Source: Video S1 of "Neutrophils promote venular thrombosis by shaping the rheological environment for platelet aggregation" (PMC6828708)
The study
The authors use in vivo microscopy of the cremaster muscle in anaesthetised mice, together with microfluidic channels and flow simulations, to study clotting in small vessels, with and without inflammation.

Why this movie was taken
It illustrates the photochemical injury model. One postcapillary venule of a wild-type mouse is filmed by fluorescence microscopy in a single greyscale panel. By the Methods, FITC-dextran (150 kDa) is injected into the blood 5 min earlier, and continuous light (488 nm) both excites the dye and causes the injury. The bright signal should therefore be dye in the vessel lumen; the caption mentions no separate label for platelets or leukocytes. The injury starts with the video and covers the whole field of view. White arrows are the authors' marks at fixed sites along the lower wall. The printed clock appears to be h:min:s and runs from 00:00:02 to 00:04:22. Venules studied were 30-50 µm wide; no scale bar is visible. Flow direction and whether the tissue was inflamed with LPS are not stated.

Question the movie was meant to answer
What, if anything, changes inside the venule during continuous illumination, when and where?

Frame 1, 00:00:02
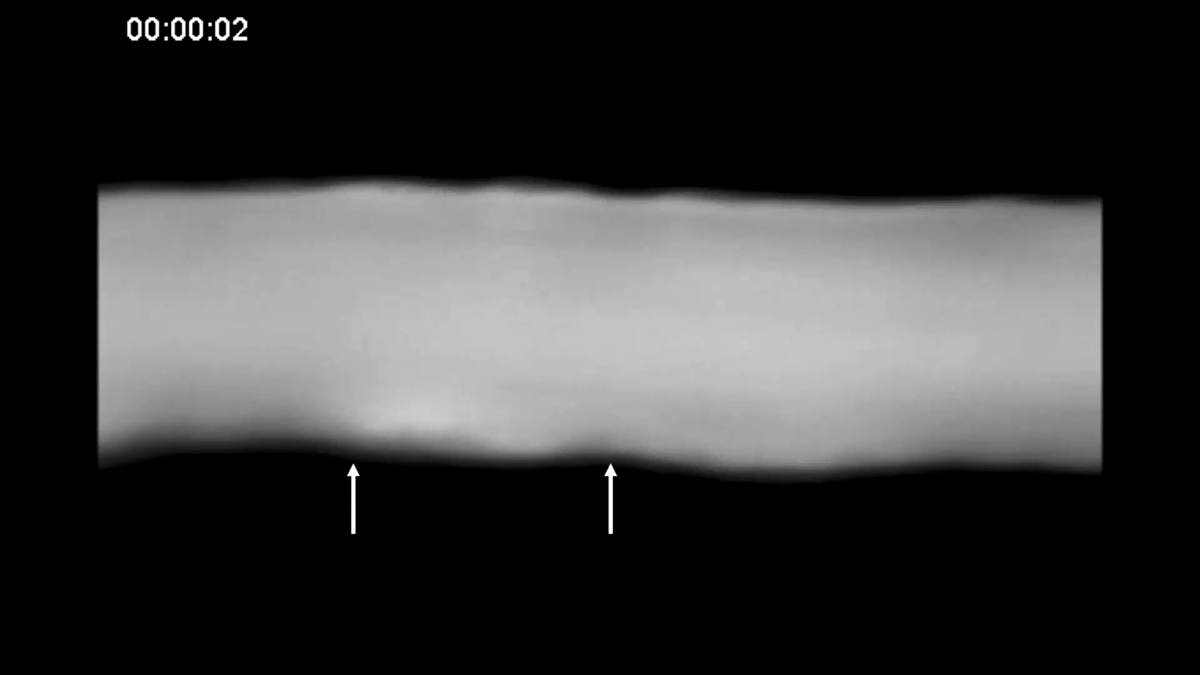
A postcapillary venule drains blood from the cremaster muscle through a thin endothelial tube. Healthy endothelium keeps that blood fluid by releasing nitric oxide and prostacyclin, holding clotting in check, and keeping von Willebrand factor stored and collagen covered. Here plasma carries 150 kDa FITC-dextran, which is too large to cross an intact wall easily, so dye marks the space open to plasma. Platelets, leukocytes and red cells exclude it, and a stable aggregate should appear as a dark gap growing from the wall.

The same light that excites the dye is known from other work to generate reactive oxygen species, which injure the endothelium and make it adhesive for platelets. Because the whole segment is illuminated, the experiment can ask whether clotting starts everywhere or at preferred sites, where wall shape and local flow may matter.

At two seconds the venule is open: dye fills it from wall to wall, no dark mass projects into the lumen, and no dye is evident outside. Moving cells are not resolved, so flow cannot be judged from this frame. The lower wall undulates, bending slightly inward near the second arrow, with dimmer plasma signal beside the first. These probably reflect vessel contour or depth, though a few already adherent cells cannot be excluded.

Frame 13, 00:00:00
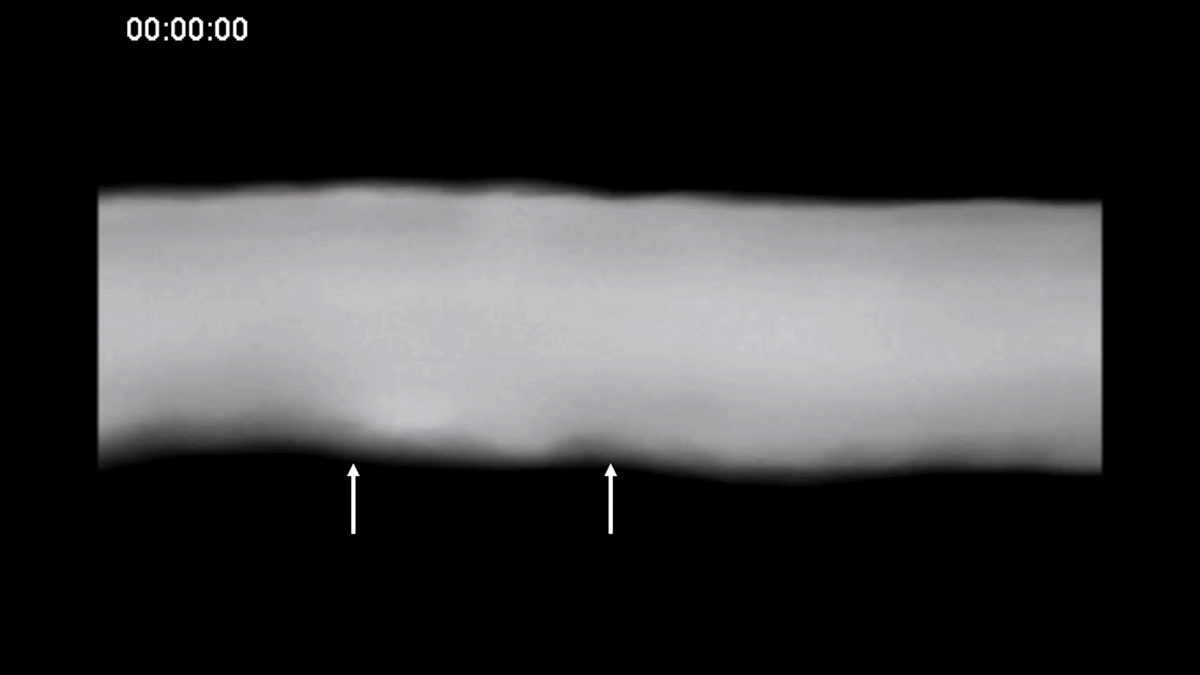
The venule remains open, with no sign yet of injury-driven clotting, but its lower wall already carries small irregularities. FITC-dextran fills the lumen between both walls, the calibre is essentially unchanged, and no dye is seen spreading into the tissue, so there is no visible narrowing or gross leakage. The printed clock runs 2 s, then 3 s, then zero. The opening images are therefore out of order, and the differences between them cannot be taken as injury progressing.

In the images stamped 3 s, bright plasma just beyond the first arrow arches over a low, dim mound, and a smaller dim bump lies just before the second arrow. At clock zero the plasma rim and the bump are in the same places, only more blurred as the tissue shifts. Features already present when illumination starts favour existing wall contour, a bulging endothelial cell or previously adherent cells over a thrombus made by this injury. Light-driven endothelial damage may be starting at the molecular level, but the dye cannot report that.

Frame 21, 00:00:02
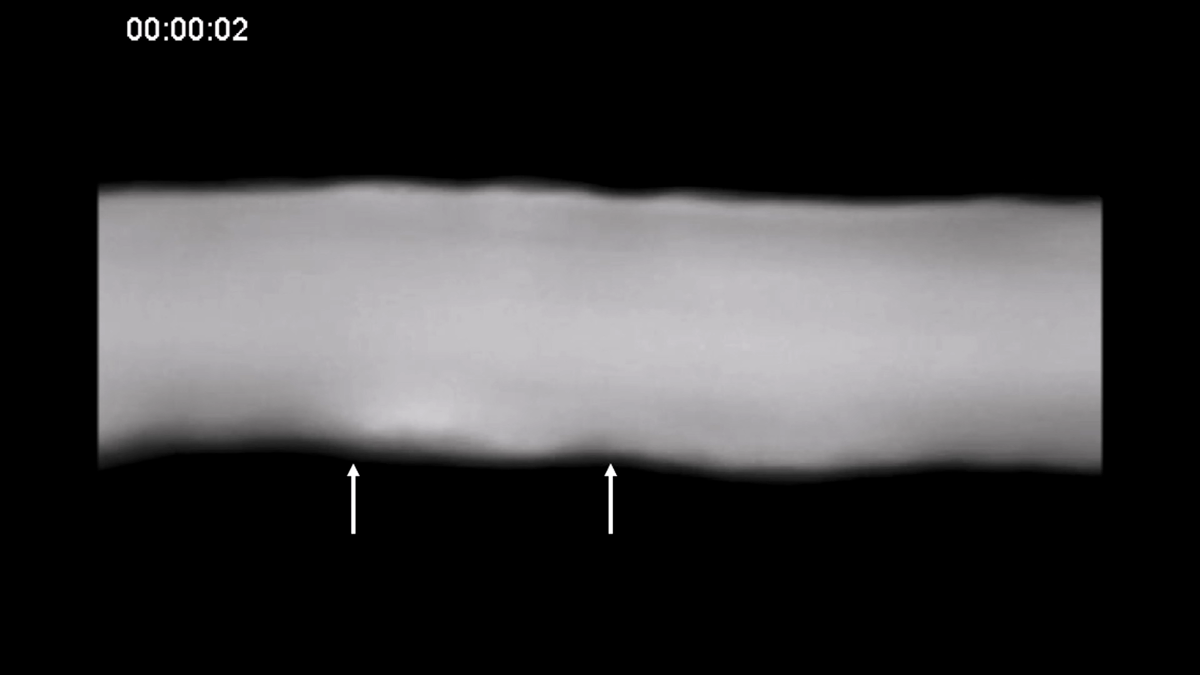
The venule has not visibly begun to clot over these two seconds, but a small body is already fixed to its lower wall. FITC-dextran fills the lumen at about the same calibre, and no dye escapes into the tissue. At 1 s, when this wall comes into focus, bright plasma arches over a low, dim mound just beyond the first arrow, and a shallower bump lies just before the second. At 2 s both blur again in the same places. A mound visible within a second of illumination is unlikely to be a new platelet aggregate, and could be a bulging endothelial cell, adherent leukocytes or a few platelets stuck beforehand.

A lag is expected: other light-and-dye studies in cremaster vessels time the onset of thrombus formation from the start of illumination, separately from occlusion (PMC5430798). The light/dye model is reported not to strip the endothelium away (PMC2788699), so reactive oxygen species probably make intact cells adhesive, perhaps through released von Willebrand factor. Those steps may be starting now, but plasma dye cannot show them.

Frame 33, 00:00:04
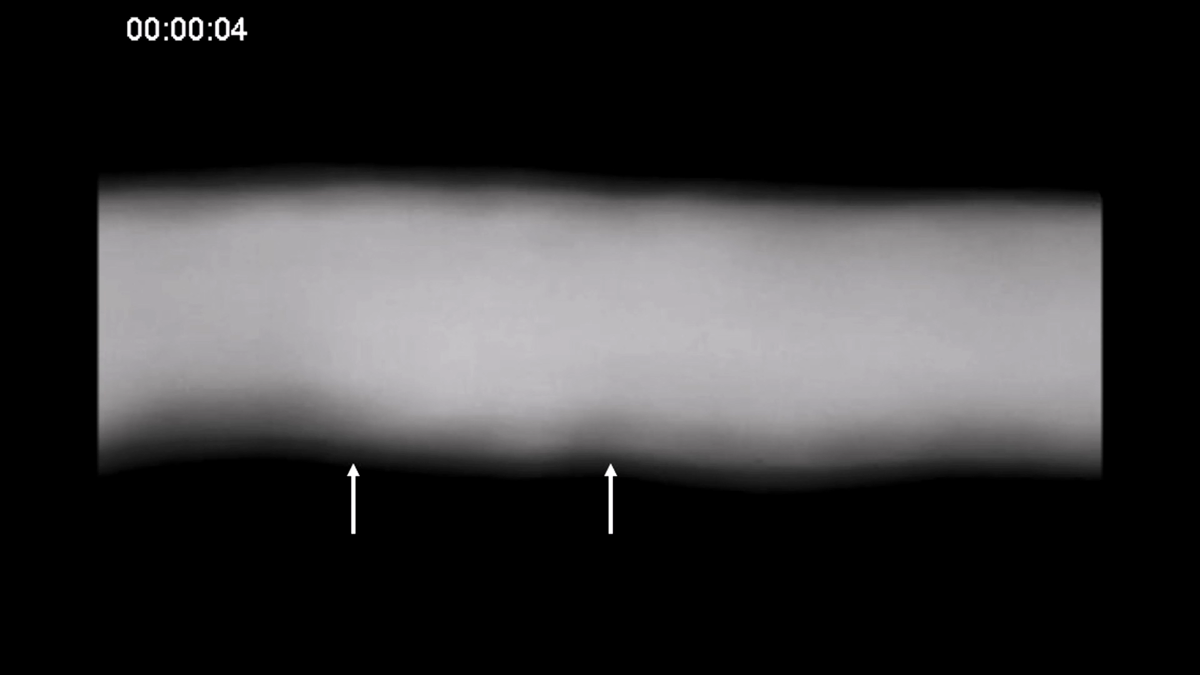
The venule still shows no sign of progressive clotting. At 3 s, when the walls come into sharp focus, the low, dim mound on the lower wall just beyond the first arrow is seen again, with brighter FITC-dextran plasma arching over it. A smaller dim bump lies near the second arrow. By 4 s the whole segment is blurred, so the loss of the mound from view does not mean that anything detached.

The bright rim near the first arrow therefore outlines a plasma-excluding body or a bulge in the wall, rather than smooth wall alone. It could be adherent leukocytes, a few platelets or a protruding endothelial cell, which dye exclusion cannot tell apart. The mound was visible within the first second and does not grow while in focus, so it probably predates the injury. Such bumps could locally disturb flow and favour later platelet capture, but that remains a guess. No dye leakage or lasting narrowing is evident.

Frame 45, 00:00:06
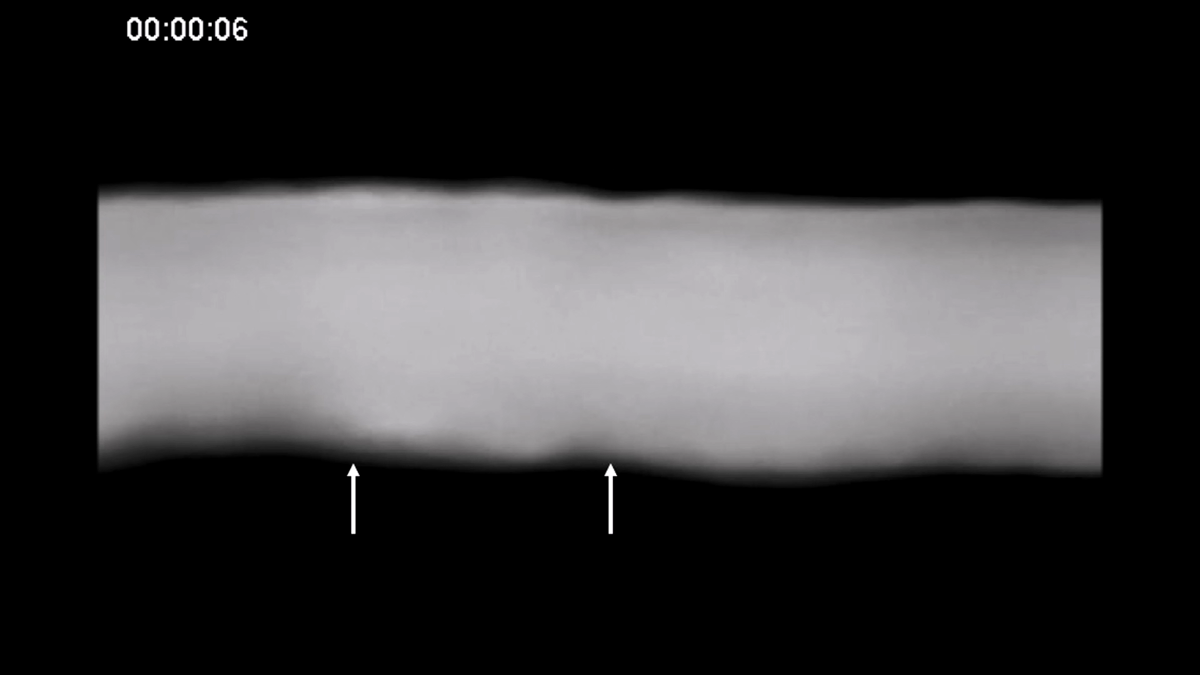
The venule stays open, and the body beside the first arrow is holding its place on the wall. As the walls come into focus at 5 s, the dim mound reappears where it was at 3 s, again capped by bright FITC-dextran plasma. By 6 s it has blurred away while the lumen keeps about the same width. A passing cell would have been carried off, so this supports something fixed, either stuck to the endothelium or part of it, with no convincing growth.

Adherent leukocytes are plausible: in other cremaster preparations, surgery alone makes leukocytes roll and stick in postcapillary venules. The bright cap is probably plasma with few red cells, which elsewhere block dye and light.

The opposite wall also shows shallow scallops at 5 s, so small irregularities are not confined to the arrowed sites. Clotting by platelets is still not evident, nor is dye leakage.

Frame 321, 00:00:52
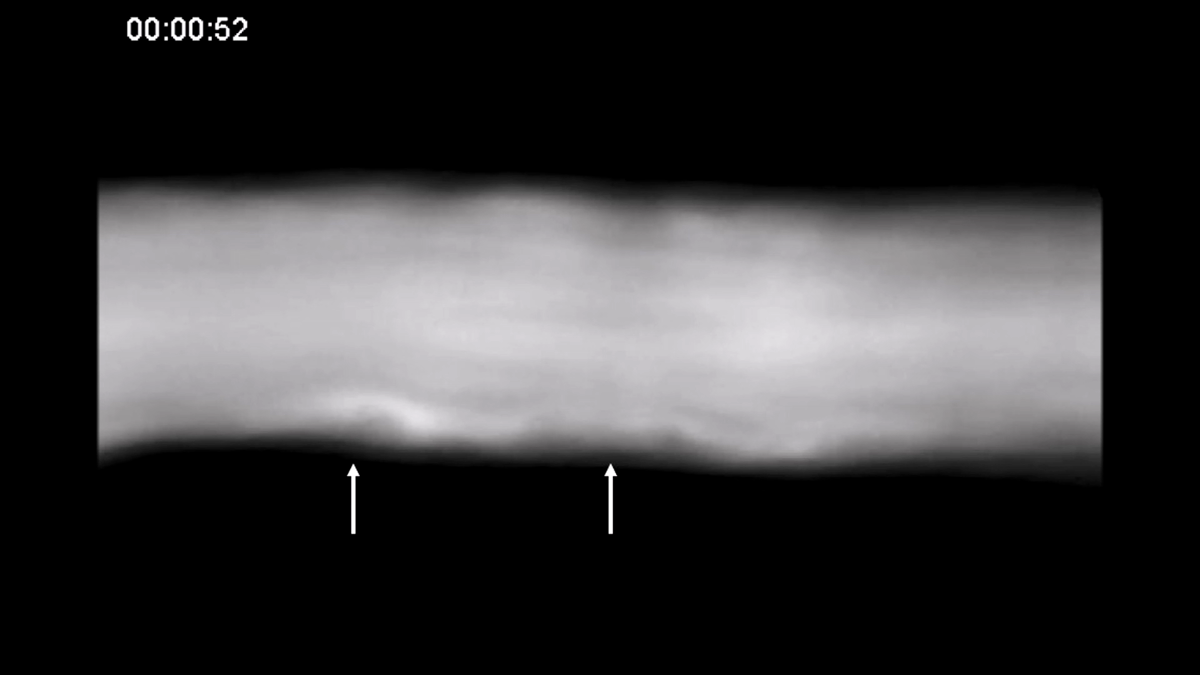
The venule may now be starting to add material to the body on its wall after nearly a minute of light, but it remains widely open. The body is no brighter at its FITC-dextran plasma cap than it was at 0:21, and a similar arch was already there in the opening seconds. What differs is its shape: its summit, which lay beyond the first arrow at 5 s, now sits almost at the arrow, a shift of roughly a sixth of the vessel's width, and the dim body looks broader. Platelets adding to the side away from the second arrow would fit, since the authors mark both arrows as sites of first platelet adherence. Refocusing or slow sliding could also contribute, and leukocytes remain possible.

A low, broad bump also spans the second arrow. The dim patch against the opposite wall was present at 3 s, so it is probably wall contour rather than new adhesion. Lengthwise plasma streaks suggest that blood cells and plasma are travelling in separate layers, and the bright cap is probably cell-poor plasma deflected around the body. Calibre is unchanged and no dye leak is evident.

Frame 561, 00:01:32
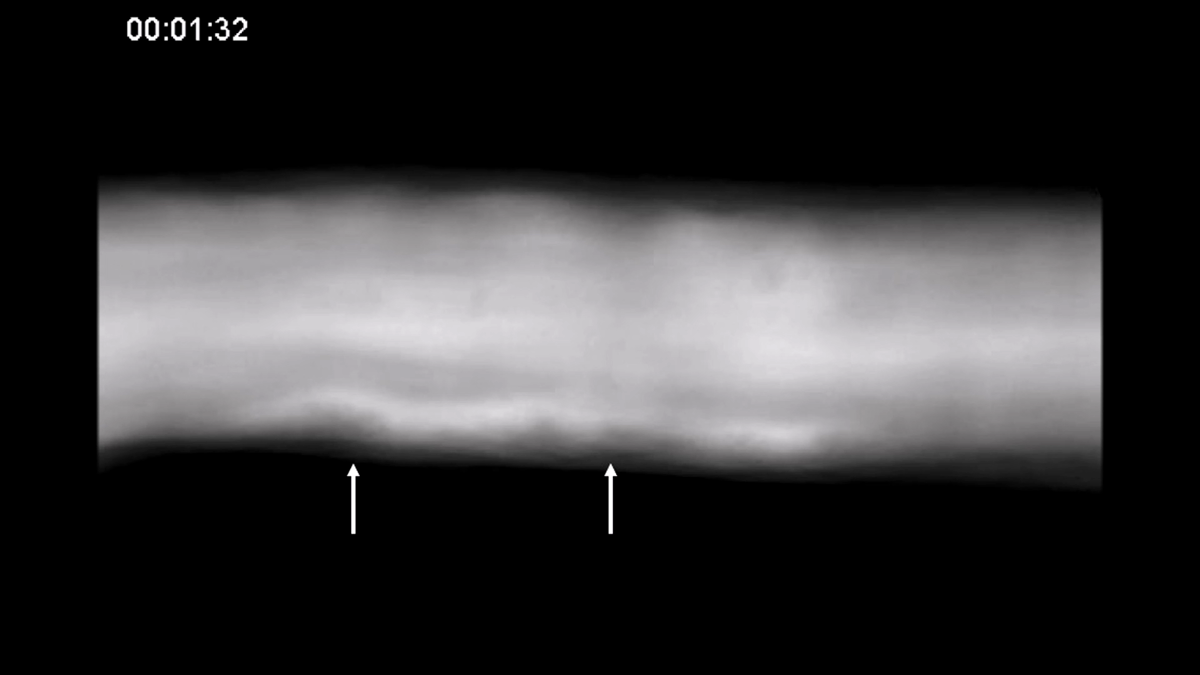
The venule is now probably accumulating adherent cells, most likely platelets, as light injury continues. On the lower wall, two plasma-excluding bodies recur whenever it comes into focus: one at the first arrow, and one just before the second where only a slight bump was seen at the start. From about 1:30 the FITC-dextran plasma over the first body clearly brightens and spreads into the hollow between them. A fainter bright strip with small dark lumps lies beyond the second arrow.

Probably the bodies deflect red cells and leave cell-poor, perhaps slower plasma in their shelter, which could help platelets stick. Flow speed and cell type are not measurable here.

The near or far wall is involved too. From 1:00, when the side walls blur, small dark specks appear within the lumen image above the first arrow, and others appear past the second arrow by 1:21. Passing cells would have been carried off or smeared, so these are probably single cells or small clumps stuck to the surface facing the lens or its opposite. The opposite side wall keeps shallow scallops without comparable build-up. The lumen remains widely open, with no evident dye leak.

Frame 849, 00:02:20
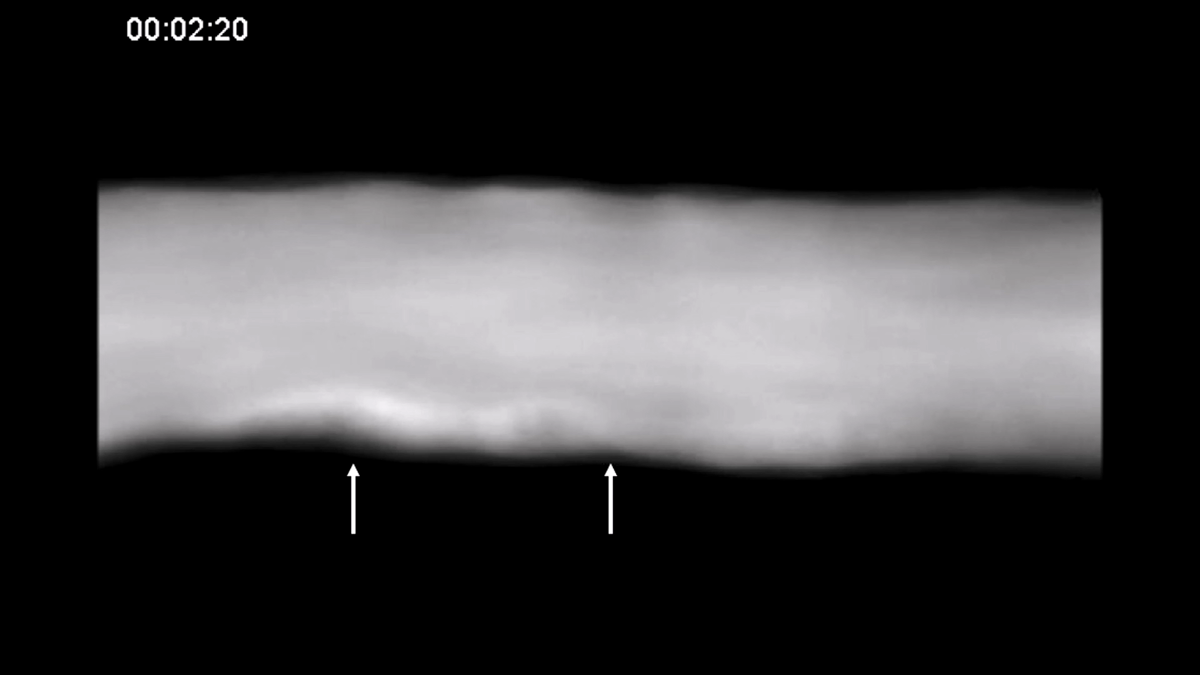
The venule is thickening its wall deposit slowly, most clearly around the first arrow, after more than two minutes of light. The dye-excluding body there is now a broad mound, and its FITC-dextran cap became distinctly brighter against the lumen between 1:46 and 2:06. The bright layer also reaches back past the arrow, about a fifth of a vessel width to the side away from the second arrow, where at 1:32 it stopped near the arrow. The smaller body just before the second arrow recurs at the same site, with plasma filling the hollow between them.

Persistence through many cycles of tissue movement argues for firm attachment. In other light-injury models, platelets bound to von Willebrand factor recruit more platelets, which could be enlarging the first body, but its identity is unproven. The bright strip past the second arrow, with small dark lumps in it, was clear until 2:06. It fades from view at 2:12-2:20 while the focus favours the opposite wall, so a third site of attachment is likely.

Dark specks recur on the near or far wall above the first arrow at 1:59 and 2:04. The opposite side wall keeps only shallow scallops. The lumen stays widely open, without evident leak.

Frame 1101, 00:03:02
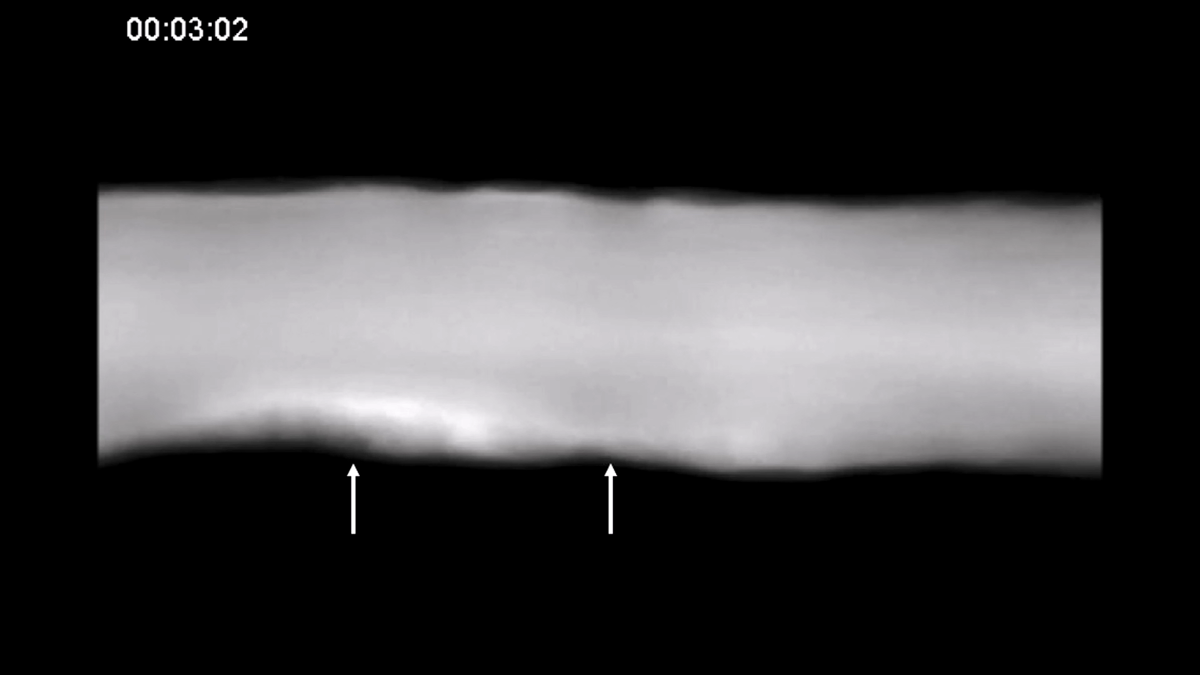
The venule is probably extending a low, patchy layer of adherent cells along its lower wall, most likely platelets joining the earlier bodies. With this wall in focus at 2:29-2:58, dye-excluding lumps run from the first arrow to beyond the second, and their uneven, mottled edges suit clustered cells better than a smooth endothelial bulge. Bright FITC-dextran plasma covers the first mound and the third site past the second arrow. On the flank of the first mound away from the second arrow, the bright layer rises from about 17% to 20% of the vessel's width, so the deposit is growing in that direction.

By 3:02 a different focus hides much of the smaller lumps, but the first mound and its bright cap remain. The cap probably marks cell-poor plasma sheltered by the mound, where slower flow could let platelets and released agonists such as ADP linger; neither is measured here.

A small dark clump also appears in mid-lumen at the far end of the segment, beyond the second arrow, from 2:44-2:58. The opposite wall keeps a shallow dim notch without clear growth. Most of the lumen remains open, with no evident dye leak.

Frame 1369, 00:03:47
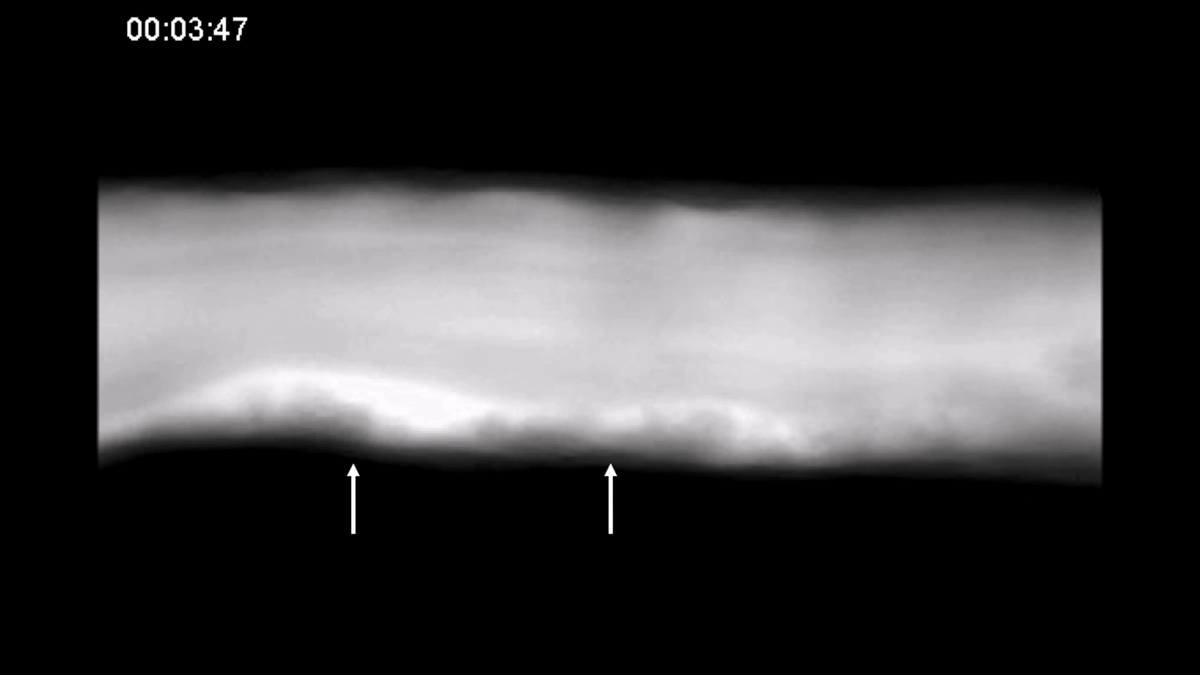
The venule is now building deposits at several places, most likely platelet thrombi, without blocking flow space. The first mound gains most on the side away from the second arrow. Its bright layer now starts more than half a vessel width from the first arrow, and rises to about a quarter of the vessel's width on that flank. The site past the second arrow thickens similarly, with lower lumps between. At 3:36, with both side walls sharp, only the first mound projects clearly, so many of the lumps probably sit at another depth around the tube.

Bright FITC-dextran plasma thickly caps the first mound and fills the gaps between lumps. That suits a loose, irregular aggregate with cell-poor plasma sheltered around it, where ADP and thromboxane could linger and recruit more platelets, though neither is measured.

Two deposits lie away from the marked sites. A compact dark cluster becomes distinct between the arrows at 3:37-3:40 and recurs when the side walls are blurred, so it probably sits on the near or far wall. At the far end of the segment, beyond the second arrow, a lobed dim mass is visible from 3:18 and clear by 3:38, reaching about mid-lumen in this projection. The opposite side wall keeps its notch without clear build-up, and no dye leak is evident.

